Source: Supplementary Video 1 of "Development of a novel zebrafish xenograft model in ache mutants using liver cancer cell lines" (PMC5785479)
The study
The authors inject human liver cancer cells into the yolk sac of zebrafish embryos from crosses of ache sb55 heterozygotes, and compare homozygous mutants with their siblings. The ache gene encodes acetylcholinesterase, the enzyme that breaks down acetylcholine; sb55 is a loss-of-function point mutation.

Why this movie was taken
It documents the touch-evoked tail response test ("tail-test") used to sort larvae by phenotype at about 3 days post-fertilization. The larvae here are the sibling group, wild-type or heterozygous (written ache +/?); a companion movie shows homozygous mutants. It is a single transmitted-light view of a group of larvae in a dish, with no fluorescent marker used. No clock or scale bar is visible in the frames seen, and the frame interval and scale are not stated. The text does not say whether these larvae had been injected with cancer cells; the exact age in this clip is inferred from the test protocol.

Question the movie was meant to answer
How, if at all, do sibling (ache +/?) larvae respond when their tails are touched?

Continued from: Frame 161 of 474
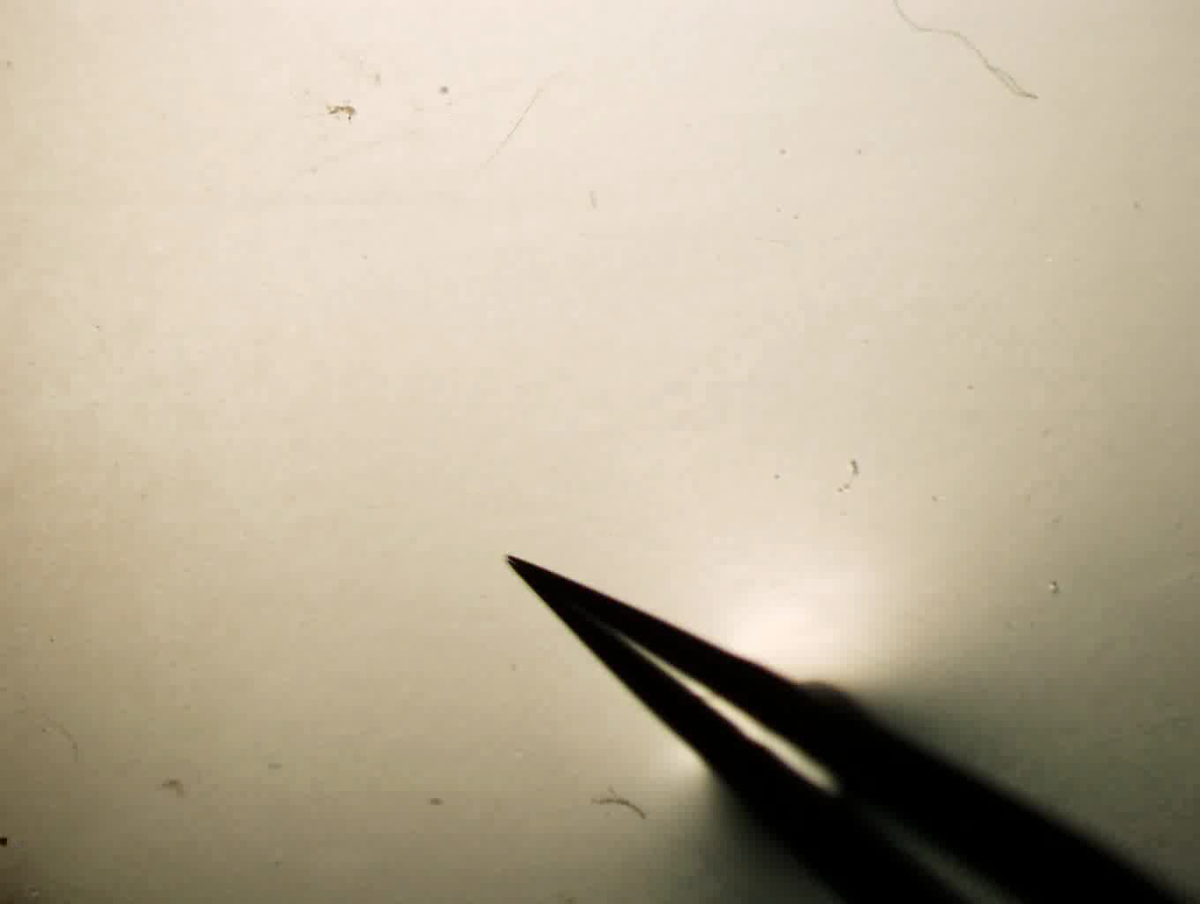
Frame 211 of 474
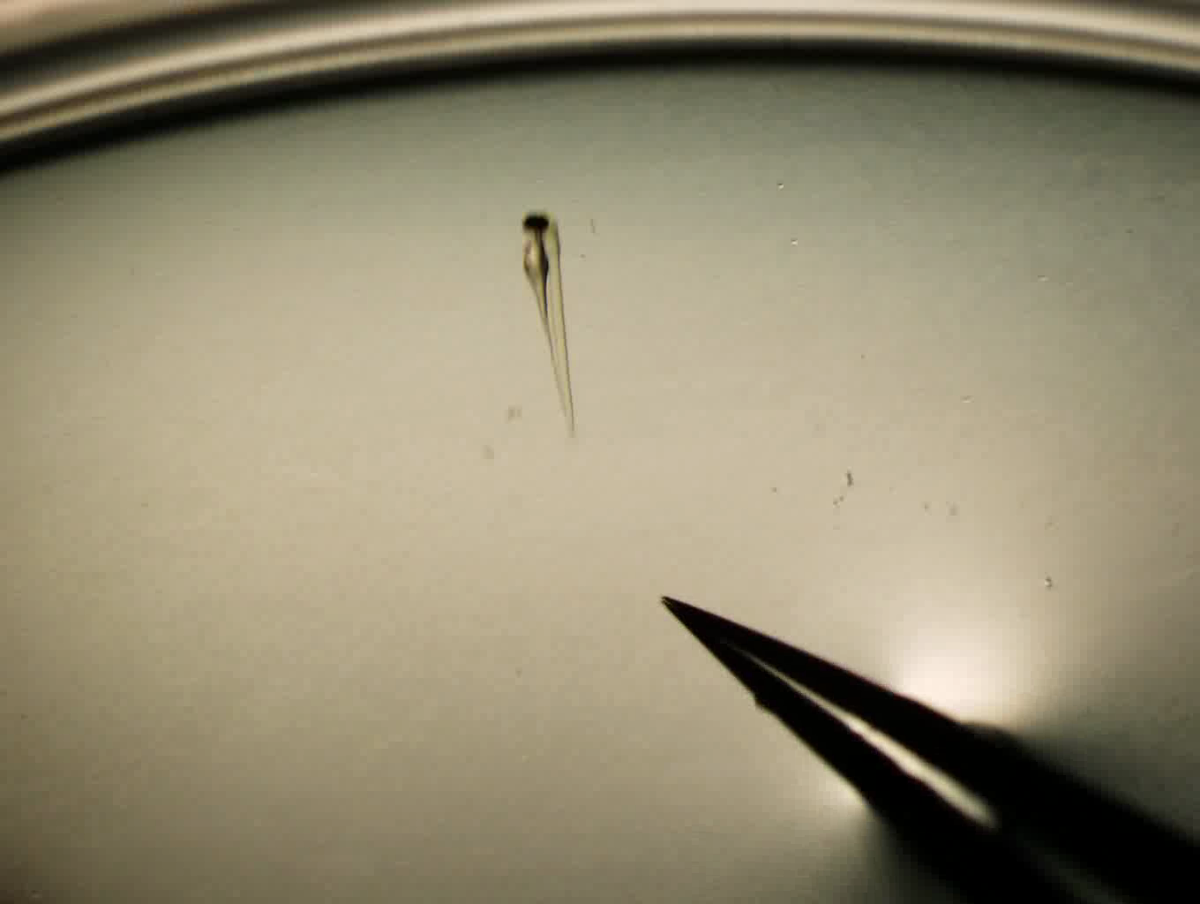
Another sibling has passed the test: it is at rest when the forceps reach its tail, and a few frames later it has left the view. The dish is moved to bring it in, and its body axis stays straight even as the forceps cross its head and yolk. The tool was therefore probably above it, because touch there should excite trigeminal or trunk skin neurons. It rolls slightly and its eyes come to overlap, which needs no muscle activity. It disappears once the tip lies over the tail, while a nearby clump of debris barely moves, so it swam away rather than drifted. The bends themselves were not caught, but so quick a departure fits repeated contractions with acetylcholine cleared between them.

A second larva, seen at first only by its tail, keeps still as its neighbour leaves, again arguing against water movement as a sufficient trigger. It now rests near the dish wall, tail toward the forceps, with relaxed, straight trunk muscle. It has not been touched and cannot yet be scored.

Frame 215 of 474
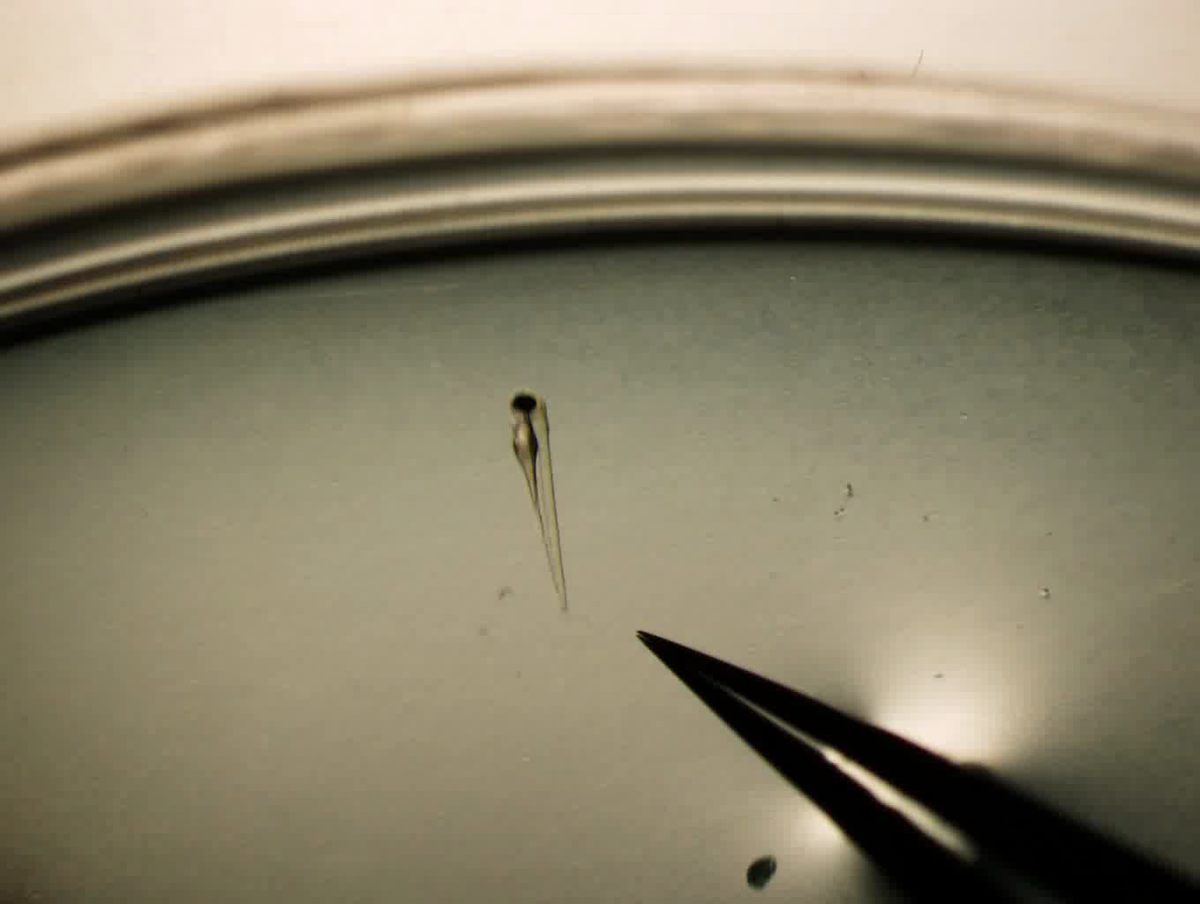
The larva near the dish wall remains at rest, its escape circuit still not visibly triggered as its tail is brought close to the forceps. It travels by the same amount and in the same direction as the wall and the debris beside its tail, so the dish is carrying it and its own muscle need not be working. Its body axis stays straight, with no bend or blur. Its eyes separate and overlap again from moment to moment, probably a slight passive rocking.

The moving dish could stimulate its otolith organs, and any water flow its lateral line, but neither input has visibly reached the threshold for swimming. In other work, Mauthner cells fire only to strong, abrupt stimuli, so ignoring gentle motion would be normal. A clear gap, roughly a third of a body length, still separates its tail from the tip, so skin touch neurons have had no direct stimulus and the larva remains untested.

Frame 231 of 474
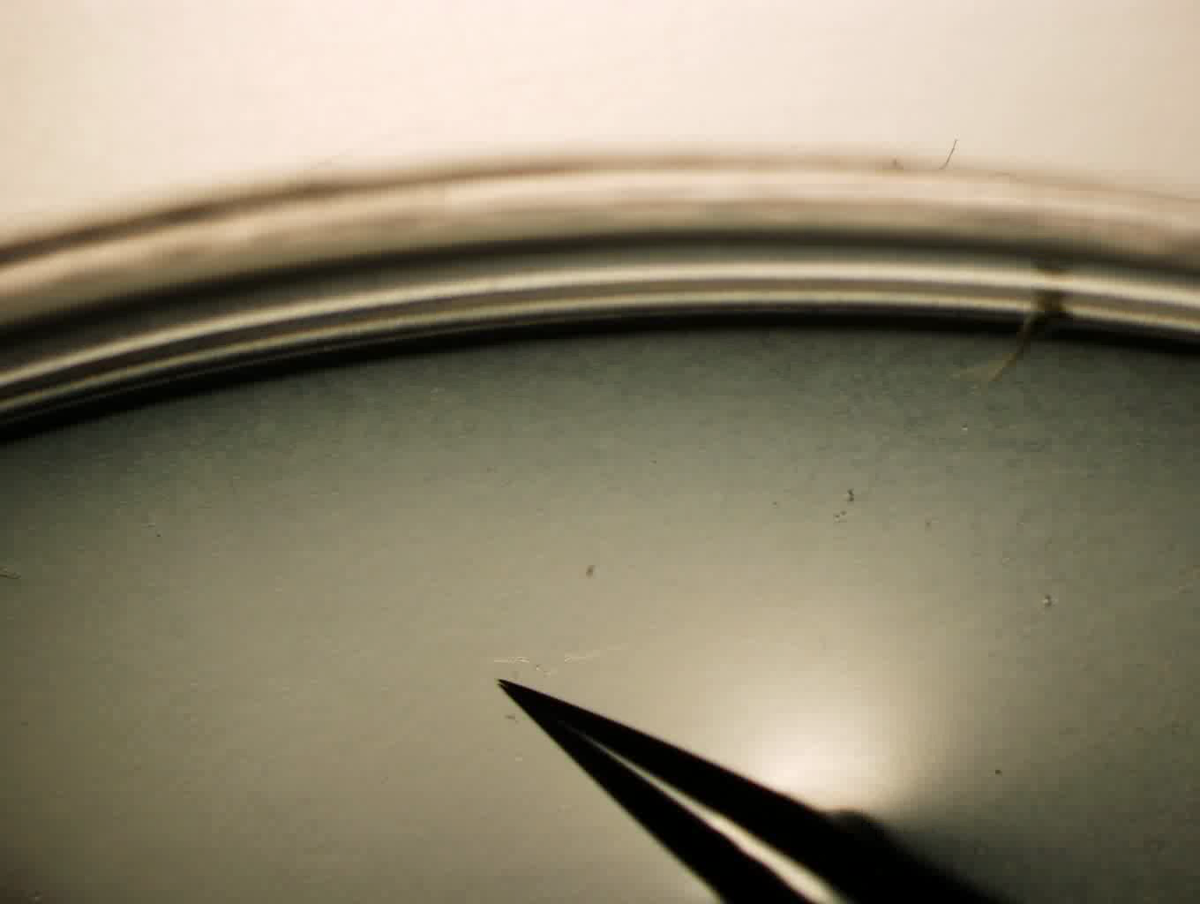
This larva has now responded as well, and it gives the clearest evidence so far that touch on the tail triggers the escape. It stays straight while the tip closes the gap and reaches its tail. Its tail is then displaced the way the tip is moving and its body pivots, while debris beside it hardly moves, so the forceps probably pushed the skin directly. The axis is still straight for several frames and both eyes now show, so this swing and roll look passive rather than muscular.

One frame after its last resting view the larva is a wavy blur clear of the tip, with opposite bends along one body. In the next its head is at the dish wall, its body more than two body lengths from where it rested and its path turned by roughly 45 degrees. Rohon-Beard neurons in the tail are the likely input. The dish itself is still, so trunk muscle must have produced the thrust. The opposite bends fit left and right muscle contracting in turn along the trunk, with acetylcholine cleared between pulses, although one exposure may merge several postures. Whether the wall stops it is not yet clear.

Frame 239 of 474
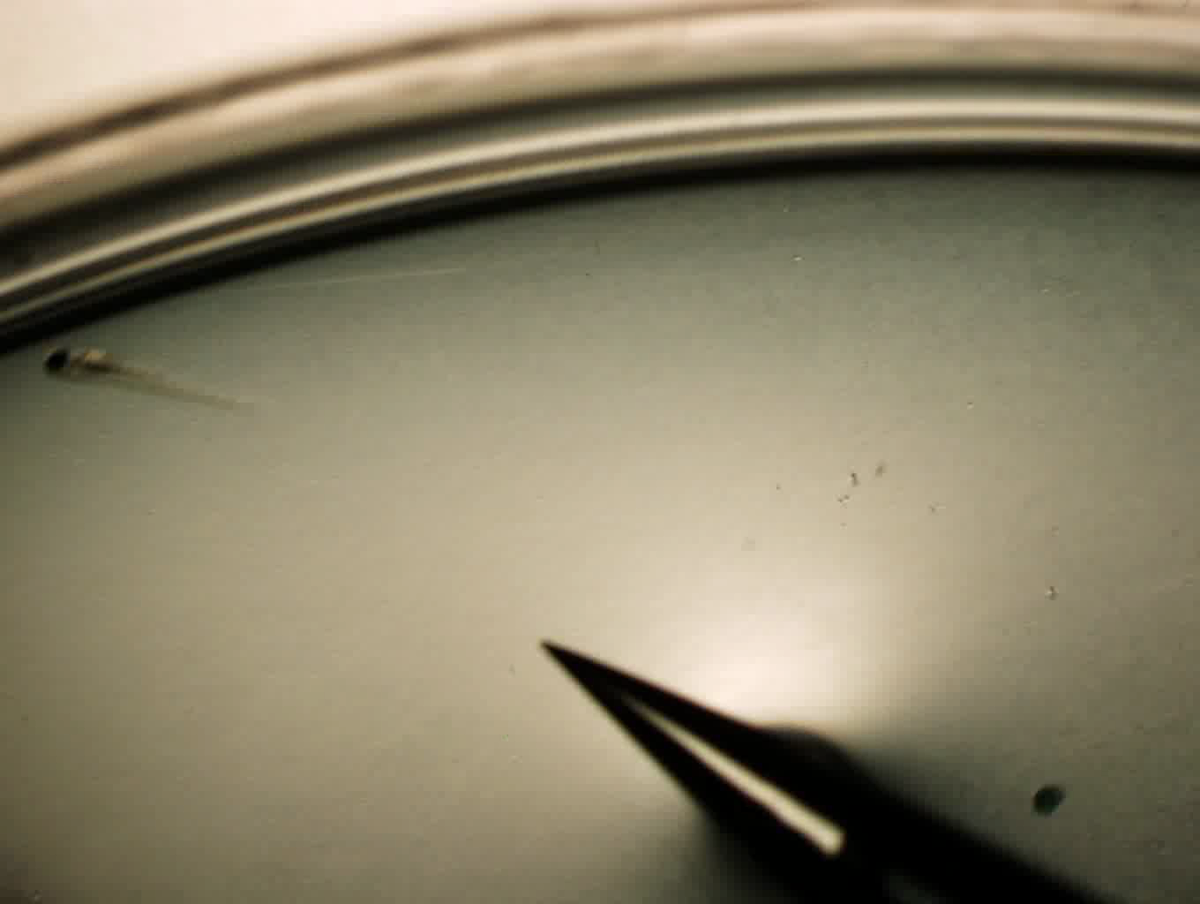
The escaping larva is nearly halted by the wall but not stopped outright: it turns and slides on alongside it. It had covered more than a body length in one frame on its way there. At the wall it advances only about a fifth of a body length in the next frame and a third in the one after, while its body swings from pointing into the wall to lying more nearly along it. The dish is still during these frames, so this slower advance is probably its own, driven by continuing or renewed left-right contractions or by gliding. Head contact with the wall could add trigeminal input. The dish then moves and the larva passes out of view, so how long it kept swimming cannot be told. The forceps are far behind it throughout.

Another sibling comes into view tail first, travelling roughly with the wall and a drifting particle. Its axis stays straight, so the dish is probably carrying it with its trunk muscle relaxed. Its tail is still well clear of the forceps, leaving it untested.

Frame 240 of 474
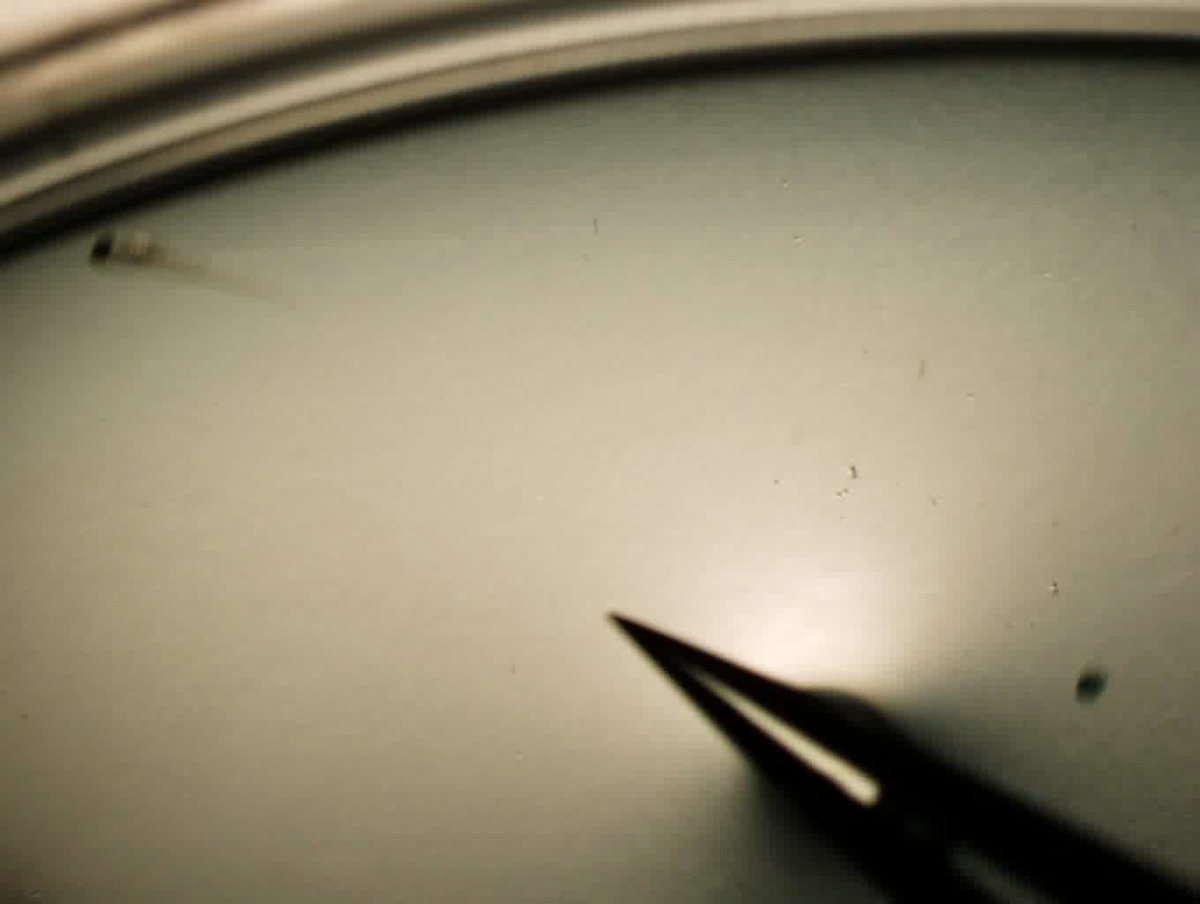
The sibling near the wall is still at rest, its escape circuit not visibly triggered while the dish carries it. Over this single frame it moves almost exactly as far, and in the same direction, as the dark particle across the dish, and the wall shifts with them, so its trunk muscle need not be contributing anything. Its body axis keeps the same angle and stays straight. The slight smearing of its head and faint tail fits this shared motion rather than the deep bends seen in its escaping siblings.

Dish movement could stimulate its otolith organs, and its lateral line if water slips past the skin, but neither has visibly set off swimming, as with the previous larva. The forceps tip remains roughly two body lengths from its tail, so touch neurons in the skin have had no direct stimulus. It remains untested, and its stillness says nothing about acetylcholine clearance.

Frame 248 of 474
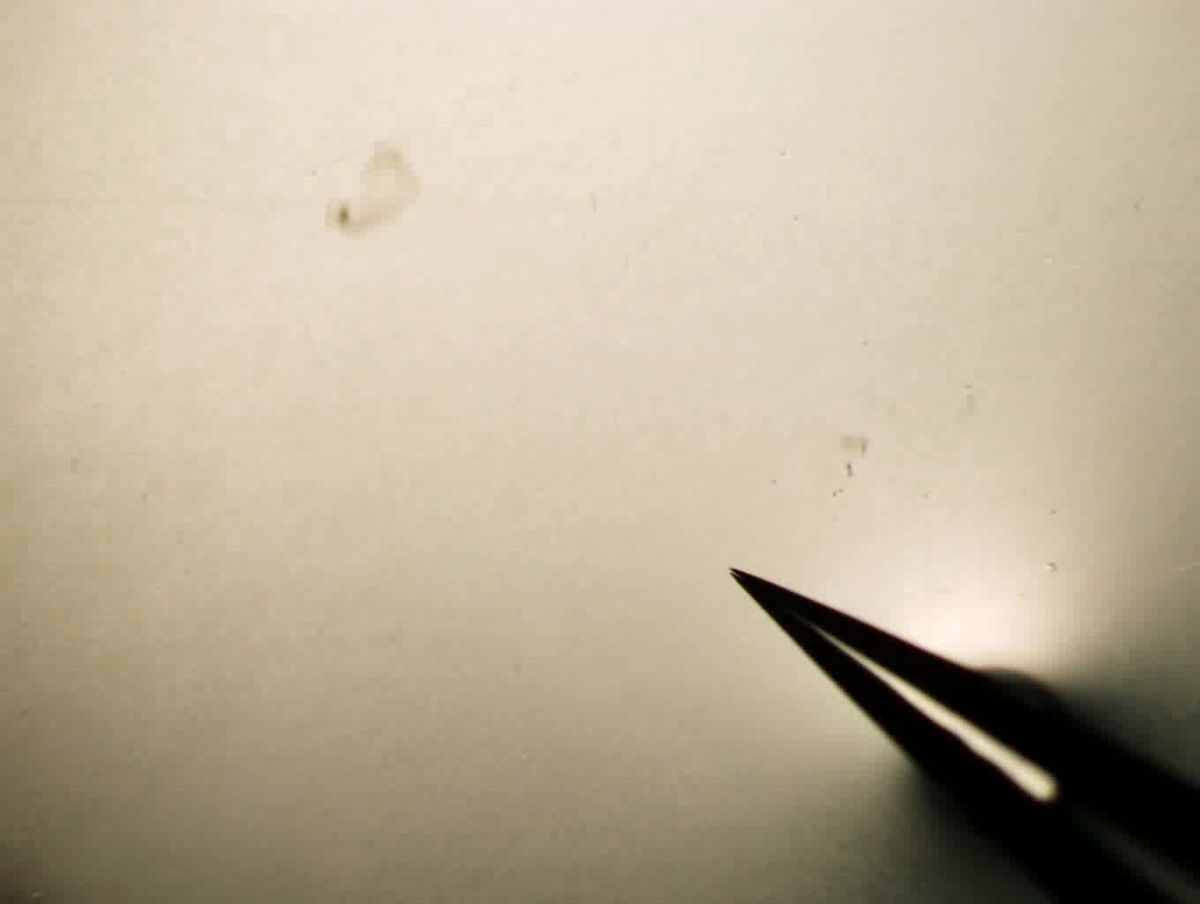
The untested sibling is carried out of view by the moving dish, so its disappearance is not an escape. Before it leaves, it shifts almost exactly as far as the dark particle across the dish. Its axis stays straight and the forceps never come near, so its trunk muscle is probably still relaxed and its touch neurons unstimulated.

A pale, curled body with one dark spot then comes into view and travels with the dark particle. It keeps essentially the same curl throughout, whereas an escape bend would reverse or relax within a few frames, so nothing suggests active muscle. It spans less than half a larva's length and lacks the dark eyes and straight trunk of the siblings. It is probably a piece of shed chorion or other debris, though a small dead or malformed embryo cannot be excluded. It has not been touched, so it should not be counted as a non-responder. No responsive larva is being tested at this moment.

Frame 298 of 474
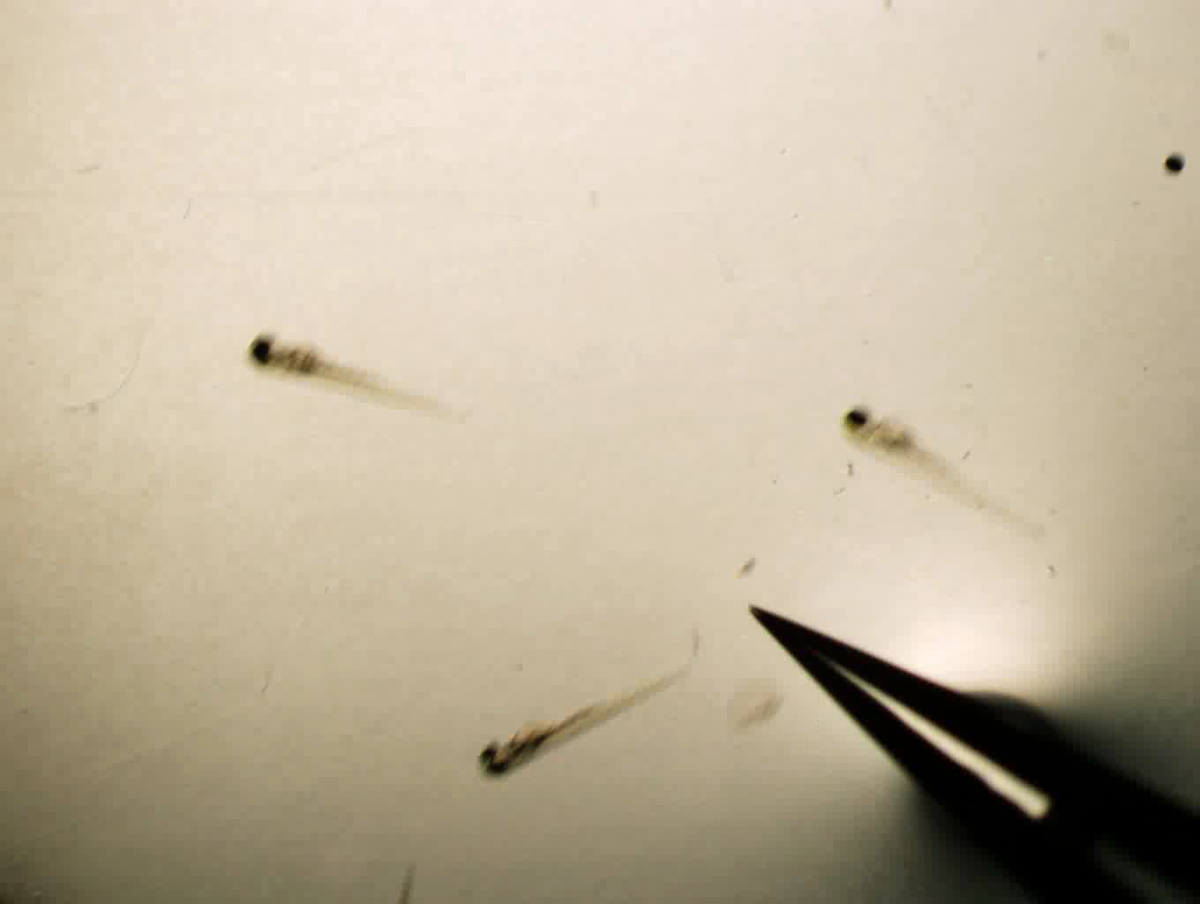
A sibling swims through the view without any visible touch, and later three others are brought to rest near the forceps. The swimmer crosses from one edge of the view to the other in about four frames, headfirst and at nearly a body length per frame, its tail blurred or doubled as trunk muscle contracts on alternating sides. The tip is never nearer than nearly two body lengths. It may have started spontaneously, or been disturbed outside the view by the moving dish or another larva. Swimming alone therefore does not prove a touch.

After a stretch with only debris in view, the moving dish brings in three larvae, and the tail of a fourth shows at the edge. They shift together with a dark particle and other debris and keep their axes without bends, consistent with relaxed trunk muscle. The eyes of at least two come to overlap at about the same time, probably a passive roll from shared water drag. One larva's tail passes close to the forceps without contact, and another's now lies less than half a body length from the tip. Neither flees, again suggesting that nearness alone is insufficient.

Familiar debris shows that the dish is back at the first site. One larva lies where the floor was bare after the first group had gone, so it must have swum there since and settled. Responses counted so far may not all come from different animals.

